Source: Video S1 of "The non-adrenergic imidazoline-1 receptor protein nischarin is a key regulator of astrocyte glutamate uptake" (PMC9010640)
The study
The authors ask whether Nischarin, a cytoplasmic protein previously linked to endosomes and to surface levels of other receptors, has any part in the trafficking of GLT-1, using cultured cells, knockout mice, imaging and electrophysiology.

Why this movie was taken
It is the basal-condition recording (no added glutamate), paired with another movie in 100 µM glutamate. Cultured rat astrocytes were co-transfected with GFP-Nischarin (green) and GLT-1a carrying an extracellular bungarotoxin-binding site, and plated on hippocampal neurons. Before imaging, live cells were incubated for 20 min at 37°C with Alexa 555-bungarotoxin (red) to label GLT-1 at the surface. Yellow means red and green overlap. Single panel. One image every 20 s, played at 10 fps; 40 frames, so about 13 min if none are repeated. The legend says time-lapse confocal, the text structured illumination. Scale bar 5 µm.

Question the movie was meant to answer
Where are the labelled GLT-1 and GFP-Nischarin in the cell under basal conditions, and how do their positions change over time, relative to each other and to the cell edge?

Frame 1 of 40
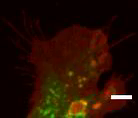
An astrocyte clears synaptically released glutamate through GLT-1, a sodium-coupled transporter, so uptake depends on how much GLT-1 sits in its plasma membrane. In other studies GLT-1 diffuses laterally and is endocytosed constitutively into rapidly recycling endosomes (PMC8079145), and Nischarin's PX domain can target it to endosomes (PMC12836620). The experiment asks whether the two meet along this route without added glutamate. Bungarotoxin tags only GLT-1 exposed at the surface during labelling, so signal inside the cell is probably transporter internalised since labelling began, although toxin swallowed with fluid could add to it.

At the start, tagged GLT-1 covers the thin, spread lamella and extends into fine filopodia or retraction fibres, as expected for a membrane protein free to spread over the surface. GFP-Nischarin instead concentrates in puncta and short elongated structures in the thicker cytoplasm, probably nearer the cell body, and is scarce at the outer margin. Between these zones, several discrete puncta carry both signals; they are probably endosomes that took up GLT-1 during the 20 min at 37°C. A compartment about 4 µm across, rich in GLT-1 with Nischarin around its visible rim, may be a large vacuole or clustered endosomes, although folded surface membrane could look similar. Overlap in one frame cannot distinguish shared carriers from stacked structures; joint movement would be stronger evidence.

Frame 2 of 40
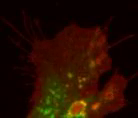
Over this 20 s step the astrocyte reshapes its edge while its internal carriers barely move. The rounded front of the lamella becomes a shallow peak with more concave flanks, and the GLT-1-bearing fibres beyond it bend or shift slightly. Local actin protrusion and retraction probably drive this, carrying the transporter along with the plasma membrane.

Most puncta carrying both GLT-1 and Nischarin keep their arrangement. The brightest isolated one shifts by almost half a micrometre with both signals still together, which fits a shared endosome jostling in place more than motor-driven transport, but one small step is weak evidence.

The large compartment keeps its Nischarin-rich rim around a GLT-1-rich core, which favours an enclosed vacuole or a ring of endosomes over a surface fold. In the side lobe, a smaller ring, about 1.5-2 µm across and carrying both signals, becomes distinct. It may be a vesicle that has just formed, or one that has just come into focus; the scale bar partly covered this area before.

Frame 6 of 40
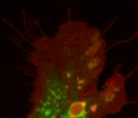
The astrocyte redistributes its edge over these 80 s, pushing the front out into a broad lobe tipped by a new filopodium while the flank beside the side lobe pulls in and the cleft between them widens. Fibres on the opposite flank stay put, probably because they are anchored. Local actin assembly and contraction would explain such opposite movements.

As that flank withdraws, GLT-1-rich patches move inward from it. One reaches the neighbouring patch that carries both proteins, without raising that patch's Nischarin signal. The others gather into a longer upper patch, where Nischarin rises by about a third relative to a steady GLT-1 signal. This could be a ruffle folding back or large vesicles forming by macropinocytosis; thickening alone would also add cytoplasmic Nischarin, so recruitment is unproven.

The GLT-1 ring in the side lobe persists and its rim gains Nischarin signal, which would fit a maturing endosome. The large compartment also keeps its rim, favouring an enclosed structure. The smaller puncta carrying both proteins still only jostle, two drawing close without clearly fusing.

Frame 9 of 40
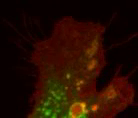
The astrocyte keeps exploring with its edge. Over these 60 s the front advances by roughly a micrometre while the filopodium at its tip shortens and disappears, and the forward corner spreads to the base of an existing fibre. The side lobe spreads outward by about 2 µm as its tip flattens. Branched actin assembly probably drives both advances, with surface GLT-1 carried along in the membrane; Nischarin shows no matching build-up at the new margins.

In the side lobe, the ring blurs while the lobe spreads, then shows again as a triangular wall around a dark centre, clearest in the Nischarin signal. A deformed fluid-filled vesicle fits, though a relaxing ruffle or thicker cytoplasm is not excluded. On the withdrawn flank, the upper patch, now about 5 µm long, gains roughly a quarter more Nischarin relative to GLT-1, whose own signal holds. The lower patch brightens in both signals without shrinking.

Deeper in, the large compartment keeps its Nischarin-bearing rim, which grows a small bulge. The two puncta that drew close are resolved as separate, so they had not fused, yet each keeps both signals while moving, modest support for shared carriers.

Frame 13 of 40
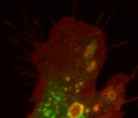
The astrocyte's side lobe switches from spreading to withdrawal. It briefly reaches slightly farther, then its outer margin pulls back by roughly 2-3 µm, leaving GLT-1-bearing fibres stretched between margin and surroundings. Contraction with weakened actin support, against adhesions holding the fibre tips, would explain this. Meanwhile the main front rounds off and extends a new filopodium.

As the lobe retracts, its ring rounds up to about 2 µm across with a dark centre in both signals. A fluid-filled vesicle, possibly a macropinosome, now looks likelier than a ruffle, though a change in focal plane could sharpen it.

On the main lobe's flank, both patches become richer in Nischarin, by roughly a fifth relative to GLT-1, as a GLT-1-rich spot joins the lower one. GLT-1 signal changes by only about 5%, so GLT-1 loss or bleaching is not the main reason; recruitment or cytoplasm thickening around the patches would fit. Beside the large compartment, a punctum carrying both proteins separates from its rim and stands about 1 µm away, as in budding, although a vesicle entering focus could look the same. The small puncta keep both signals while drifting inward by under 1 µm, more like cytoplasmic flow than directed transport.

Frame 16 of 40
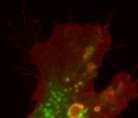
The astrocyte reverses the side lobe's withdrawal: a small protrusion appears between the stretched fibres, then the margin spreads outward by about 3 µm over the minute. The fibres may have kept adhesions that let actin-driven protrusion restart there, making this a protrusion-retraction cycle rather than net loss of the lobe. On the main lobe the apex flattens back by about 1.5 µm while the forward corner advances by a similar distance. GLT-1 follows the membrane throughout, and Nischarin again does not build up at the advancing margins.

As the side lobe re-extends, its ring fades but keeps a faint dark centre in the Nischarin signal, while the GLT-1 signal looks filled in. Flattening with the spreading lobe would fit, as would a focal shift. The lower flank patch also swings back toward GLT-1, so the Nischarin enrichment I noted at frame 13 was not sustained there; in the upper patch it was. The upper patch narrows into two joined lobes, possibly dividing or tubulating.

The small puncta barely move and keep both signals. The one beside the large compartment moves back and now nearly touches its rim, but fusion is not shown.

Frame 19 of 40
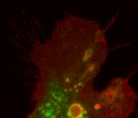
The astrocyte rebalances its edge again. The main apex regains the roughly 1.5 µm it had lost, while the forward corner withdraws by about 1.5 µm and exposes a longer GLT-1-bearing fibre. The side lobe's tip also pulls back as its far margin spreads, leaving a taut fibre. Local actin assembly and contraction probably trade places around the edge, so surface GLT-1 changes position without clear net loss.

In the side lobe, the former ring loses its outline and becomes a broad, irregular zone carrying both signals, with at most a small dark centre left. A GLT-1-rich spot flickers at its middle, but it stands out only in hue, which this recording stores coarsely, so it need not be a structure. A vesicle that flattened, tubulated or left focus would fit.

The upper flank patch stays joined and shortens to about 4 µm, and its larger half now resembles a small ring, so my suggested division is not supported. The lower patch gains a streak toward the puncta, perhaps a tubule or membrane fold. The puncta keep both signals and barely move. The large compartment loses the bulge on its rim and rounds up, while the punctum beside it comes to rest against the rim; docking fits, fusion is not resolved.

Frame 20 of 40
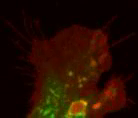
The astrocyte has not reorganised here: this frame repeats the start of the recording. The apex, the bulging flank, the narrow cleft, the smaller side lobe and the angular large compartment all return at once to their arrangement in the first frame. The small puncta carrying both proteins are back within about 0.1 µm of their first positions, which would mean reversing some 1.5 µm of gradual inward drift in one step. No cell is likely to restore its edge, vesicles and organelles independently and exactly in 20 s, so a misplaced early image is by far the best explanation, and it says nothing about trafficking at this time.

The repeat does help with one earlier doubt, because the scale bar no longer hides the side lobe. At the start, that lobe held a diffuse patch with both signals and no clear ring. The ring seen 20 s later was therefore probably new, or newly in focus, rather than merely hidden by the bar.

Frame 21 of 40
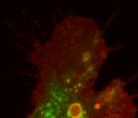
The astrocyte makes modest edge changes between frame 19 and this frame; frame 20, a repeat of the start, is left out. The front rounds off and the forward corner withdraws by about 0.7 µm, while short GLT-1-bearing filopodia appear beside the apex. The side lobe narrows toward its tip, its upper outer margin drawing in by about 1.5 µm as its lower margin spreads by at least as much. Local contraction and actin assembly probably alternate as before, with surface GLT-1 following the membrane.

Behind the withdrawn corner, a new streak about 2 µm long carries both proteins, and a GLT-1-rich patch with little Nischarin thickens at the flank's edge. Both resemble the early stage of the older flank patches, so folding membrane or new macropinosomes may be forming there again. The older upper patch shortens to about 3 µm and becomes a two-part, ring-like structure, and the lower one keeps its streak.

The large compartment stays round, and the small puncta move by only about 0.2 µm with both signals. In the side lobe, the diffuse zone carrying both proteins brightens, which could be thicker cytoplasm beneath folded membrane or gathered endosomal membrane.

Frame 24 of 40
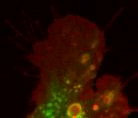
The astrocyte's side lobe shifts its protrusion from the far margin to the cleft-facing side. A thin, rounded sheet advances by about 3 µm, mostly within one 20 s step, while the far margin withdraws by about 2 µm. Rapid actin assembly or unfolding of a ruffle could supply this sheet. A bleb is possible, but scarce Nischarin signal favours a thin lamella with little cytoplasm. Surface GLT-1 fills it, again without Nischarin build-up at the edge. The main lobe similarly broadens at its opposite shoulder as its cleft-facing flank retracts slightly.

Behind the new sheet, the diffuse zone condenses into adjoining Nischarin-rich and GLT-1-rich parts. Endosomal membrane could be gathering there, though thicker or folded cytoplasm remains possible; this weakens simple dispersal.

On the main lobe's flank, the new streak and the GLT-1-rich edge patch both move inward by 1-1.5 µm, as the older patches did, so membrane appears to flow from this edge repeatedly. The upper flank patch persists, the lower one becomes a compact spot, and the small puncta stay put with both signals. A bright GLT-1-rich spot drifts about 0.5 µm toward the large compartment without contact.

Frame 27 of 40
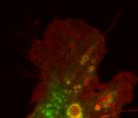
The astrocyte bridges the base of its cleft while redirecting the side lobe outward. The recent sheet flattens, then thin GLT-1-bearing membrane spans the gap, first leaving a small hole that has nearly closed 20 s later. Lamellae from the two lobes probably meet or overlap there; membrane fusion is not shown. The lobe's tip then reaches about 3 µm farther out as its lower margin withdraws, so the sheet was transient and protrusion moved on.

Behind that withdrawing margin, GLT-1-rich streaks appear in the last step between the bright GLT-1 spot and the mixed patch. They show mainly as a change of hue, with no matching bright link, so they are weak evidence for tubules or folds. The spot has drifted back toward this patch, arguing against delivery to the large compartment, which keeps its rim.

On the main lobe's flank, the GLT-1-rich edge patch moves another 1.5 µm inward to beside the lower spot, and its Nischarin signal rises from about 0.3 to 0.5 of its GLT-1 signal. That would fit a new vesicle acquiring Nischarin, or simply reaching thicker cytoplasm. The upper patch resolves again as a ring with a smaller attached part, while the small puncta hold position and both signals.

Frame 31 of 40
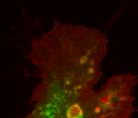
The astrocyte opens its cleft again while its front retracts. The main lobe's flank first bulges toward the side lobe and narrows the cleft, but the small hole in the bridge stays visible, and in the last 20 s it joins the cleft. The membrane above it was therefore probably in contact or overlapping, not fused. Meanwhile the apex withdraws by about 1-1.5 µm, leaving a GLT-1-bearing spike that may be a retraction fibre held by adhesion.

The side lobe extends outward, then refills the margin it had just lost. A GLT-1-rich streak remains near that former edge, which fits a fold overrun by new lamella. The mixed patch keeps a GLT-1-rich part beside a part carrying both proteins, and no streak clearly links it to the bright spot.

The upper flank structure rounds into one ring as its attached part becomes indistinct, possibly by merging. The younger streak in front of it condenses into a small punctum and follows it inward by about 1 µm, while the former edge patch settles beside the lower spot. All of these and the small puncta keep both signals, suggesting stable shared compartments. The large compartment's core looks mottled only in the last frame.

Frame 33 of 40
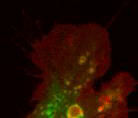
The astrocyte rebuilds its main front while pulling the side lobe back in. The forward corner regains about 1.5 µm and the cleft-facing flank bulges out by roughly 2-2.5 µm, while the apical spike is lost into the smoothed edge. The side lobe's newly refilled far margin withdraws by up to about 2 µm, uncovering a fibre, as its tip narrows and rounds. Local protrusion and contraction again seem to alternate, with surface GLT-1 following the membrane; the cleft narrows at its mouth but stays open.

The streak near the withdrawn margin fades, which fits a transient fold. A broader zone carrying both proteins now lies along the lobe, perhaps gathered by contraction. The bright GLT-1 spot moves about 1 µm toward the mixed patch and elongates until they touch, but fusion is not resolved.

The upper flank ring shows a dark centre with both proteins in its wall, strengthening the case for a vesicle. The small puncta hold position, and the large compartment's core looks more even, so its mottling was not lasting.

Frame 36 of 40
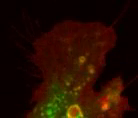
The astrocyte collapses the side lobe's tip while spreading the main front away from it. Over the minute the tip draws in by about 2-3 µm, leaving a taut GLT-1-bearing fibre that is probably still anchored at its far end. The zone carrying both proteins extends into the shrinking tip, so Nischarin signal comes close to an edge, but a retracting one. Cytoplasm gathering as the lobe contracts and thickens would explain this without recruitment to GLT-1. In the last 20 s the lobe's far margin pushes out again lower down, as the main forward corner advances by 1-2 µm. Over the whole minute the cleft-facing flank retracts by roughly 1-1.5 µm, widening the cleft.

The bright GLT-1 spot first sits beside the mixed patch, then becomes one compact body with it that persists into the last frame and gains relative Nischarin signal. Endosomes may have docked or fused, though contraction could have stacked them.

The upper ring and small puncta keep both signals and stay put despite these edge movements, and the younger punctum in front of the ring stays with them.

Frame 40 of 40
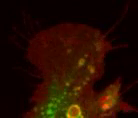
The astrocyte first pushes the main lobe's forward corner out by about another micrometre, then withdraws it by about 2 µm, while spreading the opposite shoulder by about 1.5 µm. The corner narrows to a point and leaves a GLT-1-bearing fibre that is probably still anchored. Behind it, a diffuse patch carrying both proteins grows denser, Nischarin rising by more than half and GLT-1 by about a tenth. As in the shrinking side lobe, contraction gathering cytoplasm and folded membrane would explain this without Nischarin recruitment.

The side lobe's tip sharpens and its far margin draws out into a spike. Its compact body resolves into two GLT-1-rich parts with mixed signal between them, so docking or stacking now looks likelier than the fusion I raised at frame 36.

The upper ring's centre blurs only in the last frame. It, the large compartment and the small puncta keep both signals and barely move. Under basal conditions, then, surface GLT-1 follows a restless edge while persistent inner compartments, probably endosomal, carry both proteins; binding between them is not shown.

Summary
An astrocyte clears glutamate using surface GLT-1, and endocytosis can remove this transporter. From the start, toxin-tagged GLT-1 covers the lamella and fibres, while Nischarin concentrates deeper in puncta and short elongated structures. Inner puncta and a roughly 4 µm compartment carry both.

The edge protrudes and retracts throughout, probably through local actin assembly and contraction, and surface GLT-1 follows it. By 1:40-4:00 the main flank withdraws and two large patches carrying both proteins appear inside it. From 4:00 to 13:00 the upper one shrinks from about 5 µm long to a compact ring and moves about 3.5 µm inward. From 6:40 a new streak and a GLT-1-rich edge patch follow the same route, each moving about 4 µm inward. The side lobe shows a ring at 0:20-5:00, cycles through extension and withdrawal, and narrows after 11:00.

The small puncta drift about 2-2.5 µm toward the cell body overall, while fibres outside the cell stay put for most of the recording. Frame 20 repeats frame 1, so I exclude it. The change from frame 19 to 21 fits 40 s better than 20 s, so it probably replaced a real image and later times should stand.

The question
Partly answered. Under basal conditions, tagged GLT-1 lies over the surface to the fibre tips, whereas most Nischarin stays inside (frames 1, 13, 40). They overlap in persistent inner puncta, flank vesicles and the large compartment's rim. The puncta keep both signals while drifting slowly inward at roughly 0.2 µm per minute (frames 1, 13, 31, 40), supporting shared, probably endosomal, carriers. Structures from the withdrawing flank also move inward, and in some of them Nischarin rises relative to GLT-1 (frames 6-40). Nischarin does not build up at advancing margins; it nears only retracting regions (frames 36, 40), where thickening could explain it. I saw no clear delivery back to the surface, and internalisation is inferred from position, not shown. Overlap does not show binding, that Nischarin moves GLT-1, or how glutamate changes this; hue is stored too coarsely to trust detail below about 0.5 µm.

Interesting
1. The flank structures arise where the edge withdraws, move inward and compact. In the upper one, Nischarin relative to GLT-1 roughly doubles from 1:40 to 13:00 while GLT-1 holds steady; the edge patch does the same from 6:40 to 10:40, but the later streak does not. The ratio in the brightest small punctum stays constant, so general bleaching is not the cause. GLT-1 may enter by macropinocytosis, with Nischarin joining the membrane later, or these structures may just reach thicker cytoplasm. Moderate confidence in the inward flow, low in route. Test with fluid-phase dextran, macropinocytosis inhibitors, a soluble cytoplasmic marker and z-stacks.

2. The large compartment holds GLT-1 signal inside a rim carrying both proteins and becomes rounder; it lies at the field's edge, so shrinkage is uncertain. A punctum leaves its rim by about 1 µm and returns within minutes (frames 9-19), as in budding and docking. Nischarin has been reported as a late-endosomal effector of RAB9 and RAB14 (PMC12836620), so this could be a late endosome, with GLT-1 sorted onto internal vesicles or released toxin in the lumen. Moderate confidence in the arrangement, low in its meaning. Test with Rab5, Rab7, Rab9, Rab14 and LAMP1 markers, tagged GLT-1 and electron microscopy.

3. The side lobe keeps GLT-1-rich bodies beside mixed signal (frames 31, 40), so Nischarin may mark only some GLT-1 carriers or join them late. Low confidence, because surface folds could look similar. Test by quenching or stripping surface toxin, then tracking Nischarin recruitment; a PX-domain mutant would test membrane binding.

